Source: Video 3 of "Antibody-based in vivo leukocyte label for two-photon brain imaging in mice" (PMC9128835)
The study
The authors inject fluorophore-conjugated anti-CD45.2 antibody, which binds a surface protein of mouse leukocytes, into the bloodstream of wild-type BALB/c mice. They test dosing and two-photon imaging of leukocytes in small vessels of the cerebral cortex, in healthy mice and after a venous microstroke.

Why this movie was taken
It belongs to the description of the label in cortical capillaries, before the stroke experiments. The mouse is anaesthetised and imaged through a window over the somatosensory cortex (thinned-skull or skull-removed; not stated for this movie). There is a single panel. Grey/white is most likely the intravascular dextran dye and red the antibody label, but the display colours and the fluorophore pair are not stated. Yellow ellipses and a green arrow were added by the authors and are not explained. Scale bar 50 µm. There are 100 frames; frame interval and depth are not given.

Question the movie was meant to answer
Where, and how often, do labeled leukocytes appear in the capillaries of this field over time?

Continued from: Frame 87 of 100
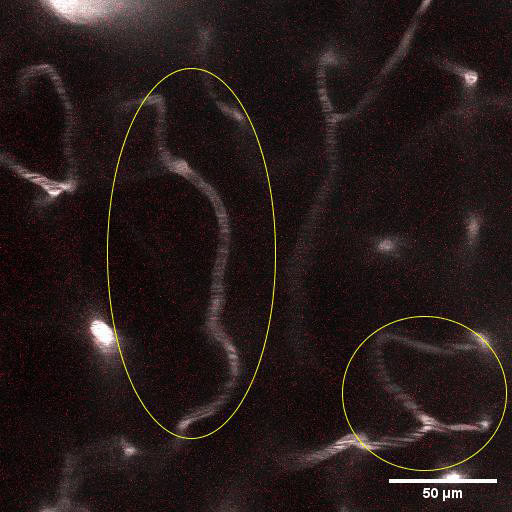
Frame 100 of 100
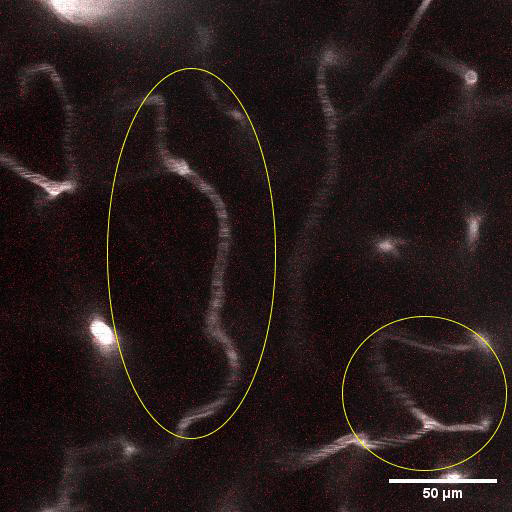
Leukocytes keep passing through the winding capillary until the end without lodging. Labelled cells, probably leukocytes, cross it about 12 µm beyond the side-branch junction at frame 93 and about 33 µm beyond it at frame 96, with plasma and red-cell banding back at both sites by frame 98. Each antibody band is only about 2 µm deep, so fast movement during the scan makes two separate cells likelier than one creeping away from the junction. Brighter plasma borders the junction side of each, as at frames 4, 39 and 83, which favours flow toward the junction. The frame 93 band also lies almost level across an obliquely running stretch, as expected of a cell moving against a downward scan, the same direction.

In the circled branches, plasma fills the short limb beyond the branch point, and still no passage is confirmed there. The link in the branched capillary has dimmed without antibody signal, probably from passing red cells or a slight focal change.

Leukocytes recur mostly in the winding capillary, all distinct ones above its lower bend, and occasionally in neighbouring vessels, always briefly. Fast cells can cross between scans, so sightings probably undercount traffic; without a frame interval, no rate follows.

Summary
Cortical capillaries carry red cells in file through dye-filled plasma, and scarce antibody-labelled cells, probably leukocytes, travel among them. Each nearly fills the lumen, so antibody signal usually replaces plasma signal where it sits. In the winding capillary, single cells appeared at frames 1, 4, 10, 12, 15, 39, 43, 54, 58, 62, 65, 67, 73 and 79. A denser run followed at frames 82–86, including two cells at once in frames 82 and 86, with later sightings at 93 and 96. Neighbouring vessels carried cells occasionally: the ring-shaped vessel at frames 3 and 68, an isolated vessel spot at 29, a dim vessel beside the large one at 52 and the branched capillary at 53. No cell was seen at the same site in two consecutive frames, and plasma and red cells returned, so transit is far likelier than adhesion or plugging. Red-cell banding persisted through frame 100, showing continued perfusion. Flow was probably from the lower bend toward the side-branch junction: plasma pockets lay on the junction side of cells at frames 4, 39, 83, 93 and 96, and bands in the oblique stretch are skewed as expected of movement against a downward scan. The scan direction is assumed, so this is not proven.

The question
The movie answers this partly. It shows where clearly: 23 distinct sightings in 21 of 100 frames in the winding capillary, all between its upper and lower bends (for example frames 1, 54 and 82), against five clear ones elsewhere (3, 29, 52, 53, 68). Out-of-focus cells probably also lay in the winding capillary's continuation at frames 6 and 43 and in its side branch at 63. Signals at the lower bend at frames 6 and 39, below the ring at 20 and in the ring at 29 are tentative. No passage was confirmed in the circled branches. How often is less clear. These are sightings, not distinct cells: some may show one cell twice, while fast cells can cross unseen between scans. The winding capillary also offers the longest in-focus path, which favours detection. Without a frame interval, no rate follows.

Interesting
1. Leukocytes came in a burst, with seven sightings over frames 82–86. Slower cells may let others catch up, or an upstream branch may release a group; chance and repeat sightings remain possible. Confidence is low to moderate. Long, fast line scans could compare arrival intervals with a random model.

2. Plasma brightened in the upper limb when a cell sat at the upper bend (frames 10, 58, 65, 85) or out of focus beyond it (6, 43), then recovered. Leukocytes may disturb red-cell spacing, perhaps by sending red cells into the side branch. Confidence is moderate, because similar brightening at frame 68 came with only a faint antibody tint. Line scans could align red-cell flux to leukocyte passages and to matched times without them.

3. The lower bend may be where blood enters and divides. A faint branch joins there, red-cell streaks skew in opposite senses above and below it, and every distinct cell lay above it. Leukocytes would then favour the upper outlet. Thinner bands beyond the junction (about 2–3 µm) than near the upper bend (mostly 4–9 µm) fit flow slowing where the side branch shares blood. Confidence is low, because opposite skew also fits converging flow if the scan ran the other way. Velocity measured in every limb, with scanning in both directions, would test this.

